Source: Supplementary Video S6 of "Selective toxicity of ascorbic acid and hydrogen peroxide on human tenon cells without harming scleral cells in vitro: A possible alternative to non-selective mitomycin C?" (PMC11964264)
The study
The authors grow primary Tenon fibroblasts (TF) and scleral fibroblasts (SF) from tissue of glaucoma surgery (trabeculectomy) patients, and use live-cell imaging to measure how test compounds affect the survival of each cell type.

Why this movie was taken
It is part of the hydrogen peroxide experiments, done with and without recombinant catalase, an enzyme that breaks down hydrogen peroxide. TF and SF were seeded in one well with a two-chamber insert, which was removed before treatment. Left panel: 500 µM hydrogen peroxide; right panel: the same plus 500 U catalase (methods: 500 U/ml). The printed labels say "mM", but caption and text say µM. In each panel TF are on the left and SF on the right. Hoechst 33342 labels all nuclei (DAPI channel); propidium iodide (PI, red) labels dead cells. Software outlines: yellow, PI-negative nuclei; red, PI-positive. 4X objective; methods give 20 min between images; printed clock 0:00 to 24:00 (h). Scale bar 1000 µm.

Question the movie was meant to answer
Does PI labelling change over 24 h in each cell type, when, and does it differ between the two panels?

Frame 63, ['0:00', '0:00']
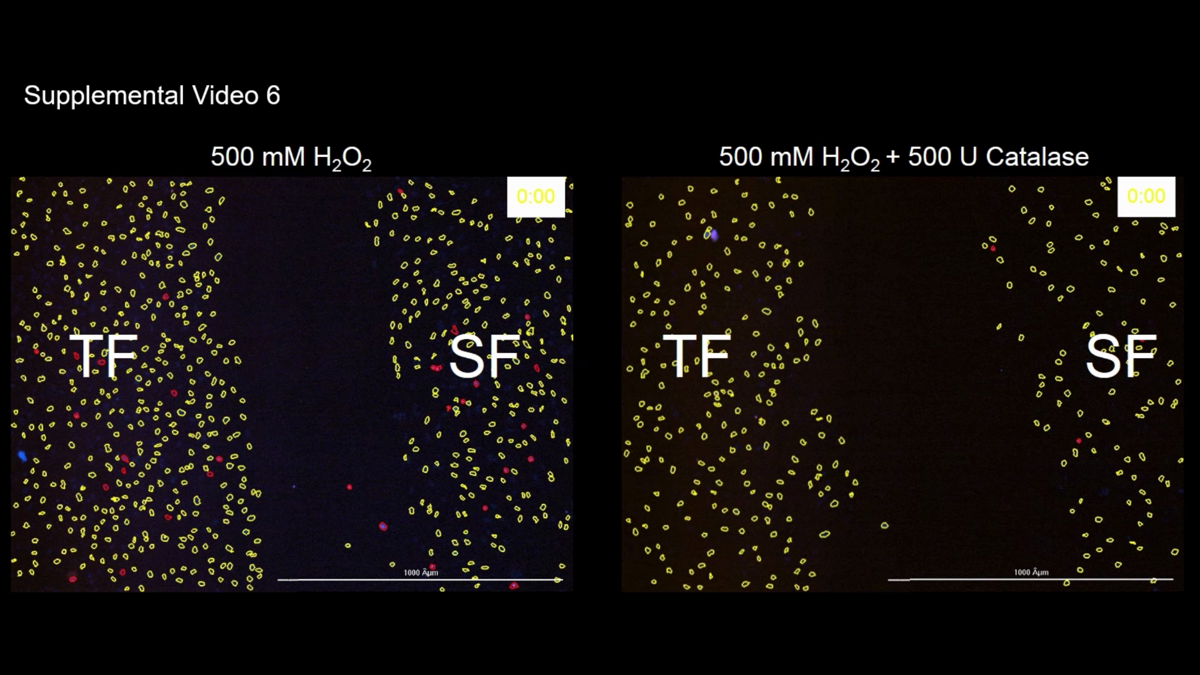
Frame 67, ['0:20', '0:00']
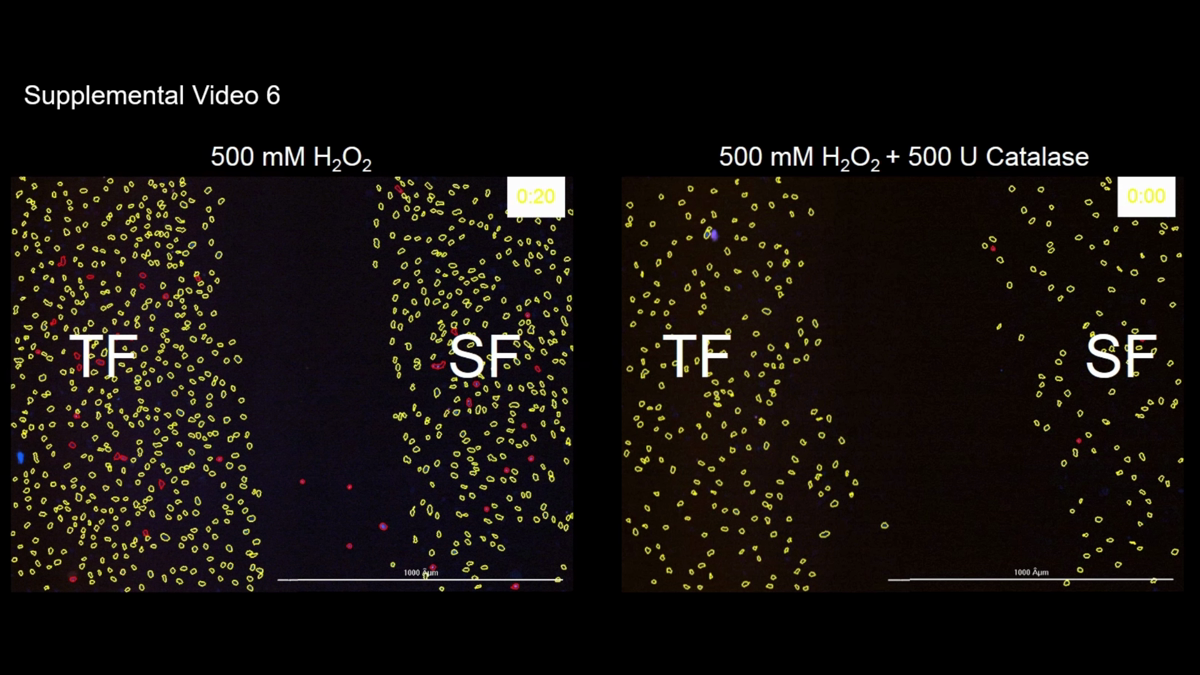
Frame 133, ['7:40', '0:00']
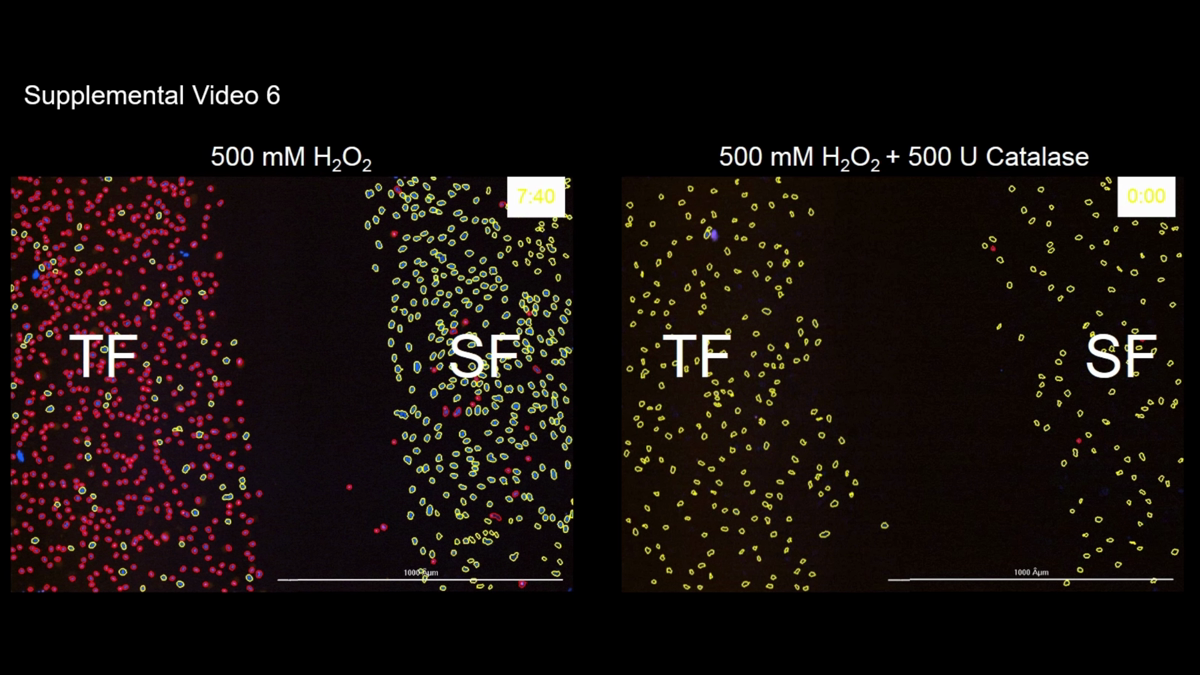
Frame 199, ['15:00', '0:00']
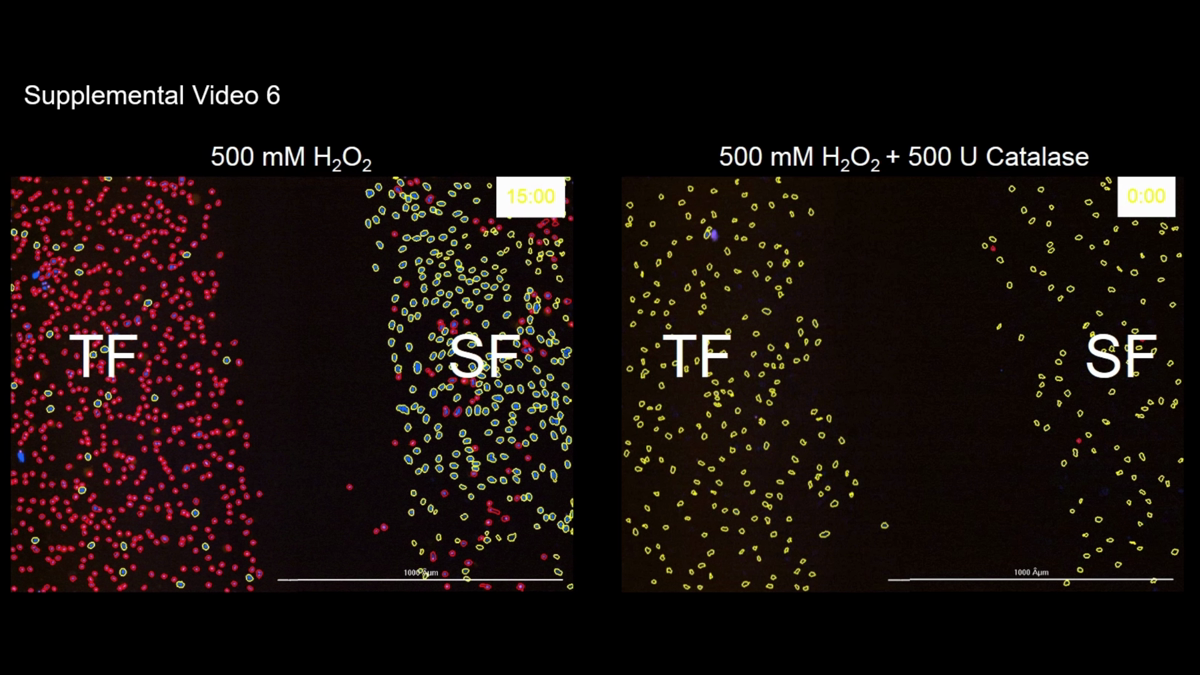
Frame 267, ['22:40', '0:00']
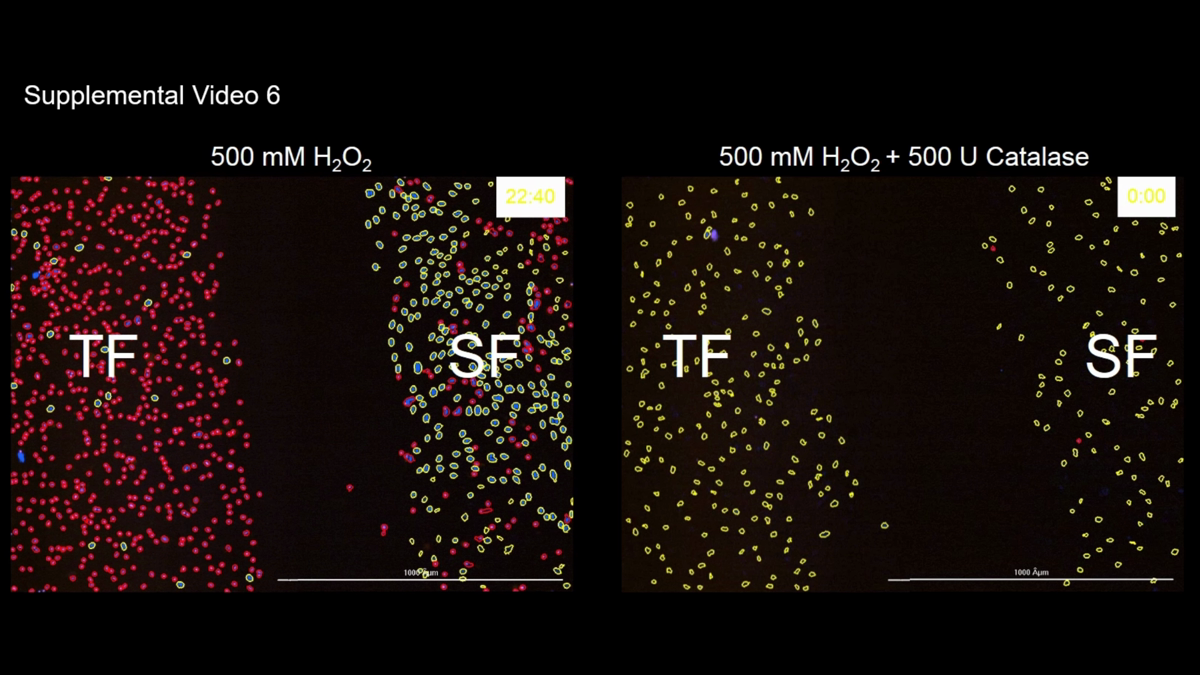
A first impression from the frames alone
TF die in a delayed, compressed wave while most SF in the same medium survive. Frames and earlier counts: TF stay near 5 to 7% PI-positive through 3:00, pass half near 5:00 and reach about 90% by 7:40. SF are still near 7% at 7:40 and reach only about 30% by 24:00. The curves differ in shape, not only in delay. Inference: most TF may cross a common threshold (PARP-1-driven energy loss, lipid peroxidation or permeability transition) that most SF stay below, through more antioxidant capacity, less labile iron or less peroxide uptake. Shared medium makes a bulk dose difference unlikely, but donor, passage or plating quality could contribute.

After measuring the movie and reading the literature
Peroxide kills Tenon cells before scleral cells
In one well containing hydrogen peroxide, nearly all Tenon fibroblasts die, mostly between 3 and 9 hours, while about 70% of scleral fibroblasts are still alive at 24 hours; the paper already plots this, and its plot at a slightly higher dose shows most scleral cells dying too.

Tenon fibroblasts (TF) and scleral fibroblasts (SF) share one well, so both meet the same added peroxide. I re-segmented the outlines every 20 minutes. TF stay near baseline for three hours (33 of 457 dead at 3:00), pass half at 5:20 and reach 363 of 420 at 7:40 and 377 of 388 at 24:00. SF are at 21 of 263 at 7:40 and climb slowly to 79 of 267 by 24:00. The first reader's numbers hold, in one well and one field. The shapes differ at this dose: the TF curve, stretched in time or lowered, misses the SF curve by 0.05 to 0.06 rms, against 0.008 for a free fit. But a broad curve in which all SF eventually die also fits (0.013), so 24 hours cannot separate spared from slow.

Controls behave as expected. In 2 of 2 catalase panels neither cell type dies much. Two ascorbate movies repeat the order: S5 and S4. Mitomycin C reverses it in 2 of 2 panels, so TF are not fragile to every insult. TF death in S6 is scattered, not a spreading front.

The interpretation is untested where it matters. No death-pathway inhibitor, intracellular peroxide probe or catalase knockdown was used. The reader suggested that most TF cross a threshold that most SF stay below, and offered several chemistries. The authors' S4 Figure supplies part of the dose series requested. At 600 uM SF reach about 0.47 at 8 hours and 0.87 at 24 hours; TF at 400 uM reach about 0.58 and 0.85. The largest gap is about 0.11, inside the error bars. This is the reader's own refutation condition, so a separate TF death programme is not needed. A threshold common to both cells remains possible. The comparison is one pair of mean curves with wide spread, and SF at 400 and 500 uM are nearly equal before the jump at 600, which does not look like a smooth shift. I give the dose explanation about 60%.

Why SF tolerate more is inferred. TF have 0.33 to 0.5 of SF catalase in 3 of 3 patients, and catalase level sets such sensitivity in cancer lines, including by silencing. Added catalase in this movie shows only that peroxide is the killer. Iron, other antioxidants and culture history remain open.

The finding is in the source paper. Fig 4d plots these curves and the text states the order and the catalase reason. What is left is a caution: by the authors' own S4 Figure the selectivity nearly closes at 600 uM, against a title saying 'without harming scleral cells'. Low interest.

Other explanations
1. Different death programme in TF (PARP-1, ferroptosis, permeability transition): about 10%. For: shapes differ at 500 uM. Against: SF at 600 uM follow a TF-like mean curve. No inhibitor or marker was used, so untested. A steep threshold shared by both cells fits the leading explanation. 2. Other antioxidant, iron or uptake differences as main cause of the dose difference: about 35%; untested, and compatible with the leading explanation. 3. Culture history (TF get FGF-2 and insulin at first; passages differ): about 15%. Against: reversed by mitomycin C; for ascorbate the text says 6 of 6 patients agree. For peroxide the number of patients is not stated in the legend. 4. Density or position: about 3%. SF death at 24 h rises away from the gap: 15/71, 25/88, 14/45, 25/63 (r 0.12, p 0.045, uncorrected). No density trend (p 0.34). 5. Segmentation or PI artefact: under 2%; the same measure finds SF death in S2 and little in catalase panels. 6. Debris from dying TF causes late SF death: about 5%. Against: SF nearest the TF die least, and S5 SF stay at 0.07 after TF die.

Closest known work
PMC11964264 (source, opened): same cells, same experiment, same curves; nothing new in the observation. Left over is only the comparison of SF at 600 with TF at 400 uM. PMC3404974 (opened): nearest outside paper. Catalase level tracks sensitivity to ascorbate in human cancer lines, silencing sensitises a resistant line, added catalase rescues; it uses end-point viability in cancer lines, not live kinetics in two fibroblast types. PMC2376787 (opened, opening passages): Hoechst/PI used for timed dose responses to peroxide in two breast lines; different cells, separate cultures. PMC8073689, PMC4165285 (abstract openings only): catalase modulates ascorbate effects; superoxide and labile iron offered where catalase does not explain selectivity.

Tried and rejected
Travelling wave of TF death in S6: none. The same test finds a gradient in S5, where a dense upper-left patch dies last (r 0.2-0.4, p<0.001); one field, so density and position cannot be separated. SF as a time-stretched TF curve, or TF timing with lower ceiling: poor fits. SF death by local density: none. TF debris killing SF: gradient runs the wrong way. First version claimed a shared dose-time relation more firmly (75%); lowered because it rests on 1 matched pair with wide errors. Searches found no direct match for the dose-shift idea.

